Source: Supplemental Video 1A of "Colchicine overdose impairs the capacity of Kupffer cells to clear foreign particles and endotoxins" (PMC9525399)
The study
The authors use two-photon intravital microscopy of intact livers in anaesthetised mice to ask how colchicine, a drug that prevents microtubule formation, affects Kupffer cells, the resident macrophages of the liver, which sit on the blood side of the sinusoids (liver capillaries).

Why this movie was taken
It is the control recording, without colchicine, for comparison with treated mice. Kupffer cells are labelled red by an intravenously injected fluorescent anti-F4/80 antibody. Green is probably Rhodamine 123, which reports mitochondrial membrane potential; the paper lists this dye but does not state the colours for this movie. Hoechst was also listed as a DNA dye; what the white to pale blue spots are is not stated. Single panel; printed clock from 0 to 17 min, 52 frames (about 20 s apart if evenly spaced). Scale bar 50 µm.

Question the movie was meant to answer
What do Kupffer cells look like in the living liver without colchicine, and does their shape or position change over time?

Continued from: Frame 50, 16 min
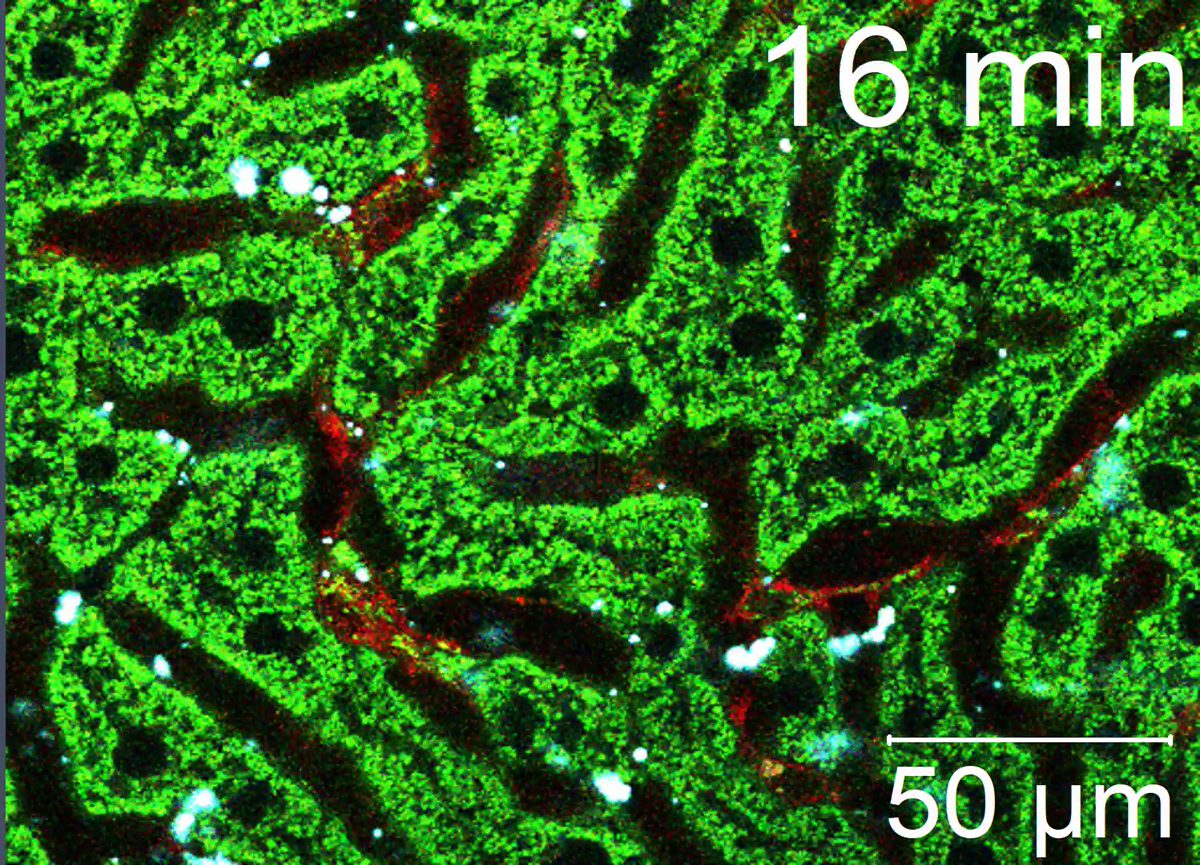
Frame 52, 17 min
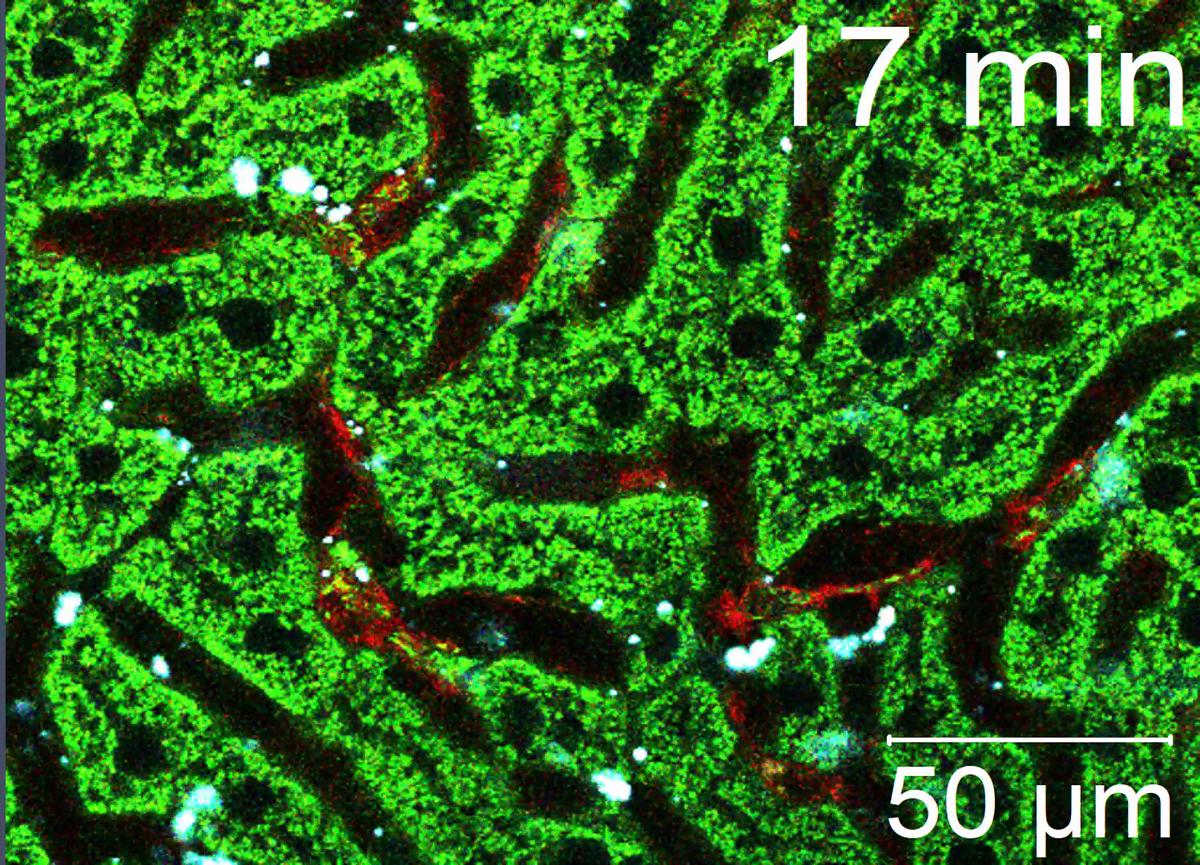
The Kupffer cells show fuller label at some of their posts as the recording ends. In the blunt-ended sinusoid, the F4/80 patch returns within about 20 s at the same place on the lower wall, roughly 8 µm long. So quick a return suggests a cell part that stayed there and had briefly thinned or left the optical plane. The corner cell gathers label into a brighter, compact mass on the lumen side of its core, with its long process intact. On the same branch, the cell beside the large bright body rebuilds a bulge at the branch point while its label farther up the sinusoid fades. The strand above the large bend keeps thinning.

Over 17 min, the control Kupffer cells reshape within tens of seconds to minutes, probably through actin, yet none clearly migrates, although an unlabelled cell crawled past them. Microtubules are unlabelled, so their contribution can only be judged against colchicine-treated livers. The hepatocytes' granular signal persists to the end.

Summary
Hepatocyte plates here border blood-filled sinusoids, where Kupffer cells hold to the walls and branch points and can sample passing blood. Their F4/80-labelled bodies keep these positions from 0 to 17 min while their surfaces reshape, probably through actin.

The corner cell folds a sheet into a 4 µm ring at 1 min, draws it about 2 µm inward and loses it by 3.7 min. From about 4 min its label surrounds a separate oval core that lasts to the end. Its long process persists throughout. The large-bend cell fills in by about 4 min, raises and withdraws a lip at 5 to 6 min and a sheet at 7 to 8 min, outlines hollows at 8.3 to 9.3 min and closes them by about 11 min. Processes lengthen and thin again between 13 and 17 min.

Two unlabelled, dye-positive cells, probably leukocytes, also visit. One stays beside the corner cell from 3.3 to 12 min. The other crawls about 26 µm along the upper-left sinusoid from 10 to 13 min, near 9 µm/min.

Hepatocytes keep their granular signal, with no obvious mitochondrial depolarisation if the dye is Rhodamine 123. Their pattern changes steadily from the start, different nuclei come into view and several sinusoids become narrower or interrupted. The optical plane has therefore probably drifted slowly in depth, so gradual losses or gains of label may not be real retraction or growth.

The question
Without colchicine, the Kupffer cells are elongated or branched and fixed to the sinusoid walls. Their shape changes within tens of seconds to minutes, but their position does not clearly change. The corner cell, the large-bend cell and the cell beside the large bright body on the corner cell's branch keep their places throughout. Reshaping is best supported by changes too quick for the slow drift: the corner ring, the large-bend lip and sheet, and a spike from the corner cell at 9.3 to 10.3 min. Overlap of F4/80-labelled area falls from 54% between images 20 s apart to 43% at 1 min. In the paper's colchicine recording, where the cells are rounded, the same measure stays at 76% and 75%, while the hepatocyte pattern loses equally little in both. This fits slower Kupffer-cell reshaping after colchicine, but it is one field per condition and thin processes give lower overlap. A thin section with depth drift cannot give whole-cell shape or volume, and neither recording shows microtubules directly.

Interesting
1. The corner cell's ring closes, narrows and moves inward within about 2.5 min. This could be macropinocytosis. Confidence is moderate that a ruffle closes and low that it takes up fluid. Fast z-stacks with injected fluorescent dextran would show whether rings enclose plasma.

2. A dye-positive cell adheres beside the corner cell's upward process for nearly 9 min, changes shape and leaves without visible engulfment. It could be a patrolling leukocyte in contact with the macrophage, or one merely slowed at a narrow place. Confidence is moderate that both visitors are leukocytes and low for their type. Labels for natural killer T cells, neutrophils and monocytes would identify them.

3. Unlabelled oval cores persist in the corner cell and in the cell beside the large bright body, and dye-positive granules accumulate in the large-bend cell from about 11 min. The cores are probably nuclei and the granules the cells' own mitochondria, brought into view by depth drift; ingested material is an alternative for the granules. Confidence is moderate for the cores and low for the granules. A macrophage nuclear and mitochondrial reporter imaged in z-stacks would separate these.

4. A diffuse pale patch, roughly 20 µm long, in the blunt-ended sinusoid fades steadily through the movie. It could be an autofluorescent wall cell or stalled blood cell drifting out of focus, or it could be bleaching. Hoechst is less likely, because hepatocyte nuclei stay dark here. Confidence is low. Spectral imaging and an endothelial reporter would test this.

